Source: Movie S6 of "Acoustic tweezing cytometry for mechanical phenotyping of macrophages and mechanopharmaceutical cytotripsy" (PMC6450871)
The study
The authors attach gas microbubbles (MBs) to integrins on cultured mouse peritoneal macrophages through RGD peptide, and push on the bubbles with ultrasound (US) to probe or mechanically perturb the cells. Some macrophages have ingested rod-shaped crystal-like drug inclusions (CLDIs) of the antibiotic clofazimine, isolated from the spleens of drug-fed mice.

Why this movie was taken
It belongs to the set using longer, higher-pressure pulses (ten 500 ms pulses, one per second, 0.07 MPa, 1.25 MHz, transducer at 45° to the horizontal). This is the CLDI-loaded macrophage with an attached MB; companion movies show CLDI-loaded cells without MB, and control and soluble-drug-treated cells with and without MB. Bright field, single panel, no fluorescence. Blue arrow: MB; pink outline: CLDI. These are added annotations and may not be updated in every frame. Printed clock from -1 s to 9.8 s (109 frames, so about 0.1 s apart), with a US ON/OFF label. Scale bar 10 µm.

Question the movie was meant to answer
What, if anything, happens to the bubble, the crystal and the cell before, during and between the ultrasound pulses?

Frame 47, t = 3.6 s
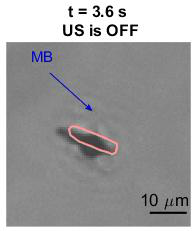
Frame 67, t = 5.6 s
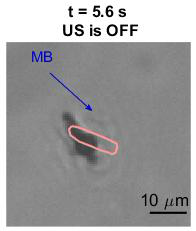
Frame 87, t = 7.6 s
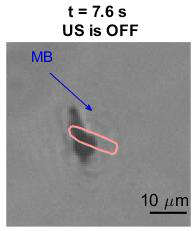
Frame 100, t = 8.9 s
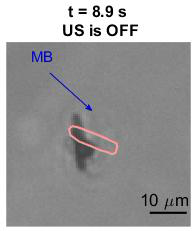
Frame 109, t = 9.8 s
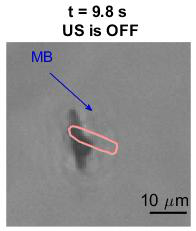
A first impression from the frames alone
Crystal converges on a near-stable orientation roughly along the bubble's first push, like a weathervane. Seen: from the fifth pulse the lasting turns shrink: about 40°, at most 5-10°, about 20°, near zero, about 5°, about 3°. The long axis ends roughly along (within about 25° of) the direction in which the bubble first jumped, with the more bubble-laden end on the downstream side. Inference: the cell acts as a compliant pivot and the bubble drags its end of the crystal downstream until the torque disappears. This would explain why late pulses give mostly transient motion without requiring the cytoplasm to stiffen. The earlier turns in the other direction would then be an unstable start with the bubble near mid-crystal. Stiffening, fading bubble force or surface contact could give the same plateau. This is one cell, and the alignment is only approximate.

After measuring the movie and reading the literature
Crystal's angle settles under repeated pulses, cause unknown
In one ultrasound-driven macrophage (1 of 1 such movies) the drug crystal turned widely for seven pulses and then rested within about 6 degrees of one angle, while still shifting sideways, and the measurements do not show that it was pointing along the push like a weathervane.

What cannot be tested comes first. The movie gives one cell and ten pulses, no depth information, and the in-plane beam direction was not found. No other listed movie combines a crystal, a bubble and these pulses. The cause of the plateau is therefore open.

What is seen: the crystal's resting angle makes large moves through pulse 7 and then stays within 6.4 degrees. Lasting turns were -15.5, -20, +27, +10, +41, -4, +21, -5, +6 and -3 degrees, and two angle measures agree. The small late turns exceed the OFF scatter of under 1 degree and alternate in sign. Random ordering would give such small late turns with p of 0.02-0.05, on a split chosen after looking. Only the angle settles: pulses 9 and 10 still left the crystal centre and bubble about 1-2 um from where they had been. Length and width also change, so tilt or roll is possible.

The weathervane reading is not supported. The final axis is 28 degrees from the first bubble jump, which a random axis would match 31% of the time. A weathervane should turn with its lever arm and stop when the arm vanishes. For push azimuths of 90-110 degrees the arm was positive before all nine later pulses, yet the sign matched in 5 of 9, and 2 of 5 late. At 107 degrees the final arm was no smaller than before a 10-degree turn. At 70 degrees the late arm is small, but it was equally small before the 27-degree turn. At pulse onset the bubble moved left or up in 6 of the 9 later pulses and along its first jump in 2. Some evidence leans the other way: the bubble does sit toward the lower end, and signed arm and turn correlate weakly (rho 0.35-0.55). The tests assume the crystal centre as pivot and a bubble blurred into the crystal, so they weaken the idea without excluding it.

Mechanical settling is a simpler candidate. In crystal-free S8 the bubble's lasting step falls from 1.53 to 0.06 um, and a stem-cell paper from the same laboratory describes a stable state after initial large deformation. But S6 turns do not decay smoothly and its position has not settled, which counts against it, so I hold it at 40%. Flattening on the dish and fading force remain. The +41 degree turn coincides with the bubble crossing the crystal axis, a single event.

The source paper pictures the near-vertical end state in Fig 4A and quantifies first-pulse rotation; no plateau or alignment was found in it.

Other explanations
Weathervane torque nulling (about 15%). FOR: final axis within 9-31 deg of azimuths 70-110 (1 deg at 80), bubble on the lower half; at azimuth 70 the late arm is small (0.4-0.7 um). Turn-versus-signed-arm rho is positive, 0.35-0.55 over 70-110 (n = 9 pulses), which points its way but weakly. AGAINST: lever arm about the crystal centre was positive before all of pulses 2-10 for azimuths 90-110, but turns were -,+,+,+,-,+,-,+,-: sign match 5 of 9 (6 of 9 at 70-80), and 2 of 5 in pulses 6-10. At 107 deg the final arm is 1.6 um versus 1.4 um before the +10 deg pulse; at 70 deg it was just as small (0.6-0.7) before the +27 and +10 deg pulses. |arm| vs |turn| rho 0.13-0.33. Onset bubble motion is -139 to -167 deg (left, slightly up) in pulses 3-6 and 8, -117 in pulse 10, against 99 and 98 deg in pulses 2 and 9, which do fit the first jump; pulse 7 is 0.2 um, uninformative. Whole-dark-mass centroid agrees for 4-6, 8, 10. Recoil after a positive-sign turn could give small negative turns, so sign failures weaken rather than exclude it.
Dish/cortex contact or flattening (20%): length rise fits; no z data.
Fading bubble force (10%): inscribed radius 3.1 to 2.9 um and steady offset change argue against; falling onset change (8.0, 4.6 ... 3.1) is for it.
Chance in one cell (10%).
Cell rupture changing the load (5%): outline fades, no PI channel in the movie.

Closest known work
Nearest: PMC10590420 (opened): bubbles on stem cells, 0.5 s pulses at 1 Hz; the linkage 'reached a stable state after the initial large deformation', while residual displacement generally increases; bubbles move in different directions in one field. Left as new here: a per-pulse angle series for one crystal, n = 1. 
PMC6450871 (opened): the source; crystal rotation, no settling analysis. PMC6113316 (opened): partial retraction, resting position shifts ~0.6 um over 7 pulses; no crystal. PMC4728338 (opened): magnetic wires as intracellular rheometers, rotating-field torque. PMC11020374 (opened): oblique magnetic bead chains in Stokes flow, not cells. PMC1524958 (search result only): ingested magnetic particles twisted in macrophages. No paper on a rod in a cell aligning with an acoustic push was found.

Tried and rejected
Full-resolution fit gave no output; redone at half resolution. The ~95 deg overshoot in pulses 7-8 rejected on Feret. Beam azimuth from companions: first-push directions 107 (S6), 110 (S5), 71 (S8), 159 (S10, 0.4 um) disagree, so 70-110 was scanned. S11 late maximum pixel changes (~10-12) are not read as crystal motion: debris passes and frames look unmoved. S5 crystal shift ~0 px is unreliable, as the static outline dominates the correlation. S1 opened, not measured. Not run: pivot other than crystal centre; 3D tilt. My earlier statement that the system settles was narrowed to the angle after checking position in a check.

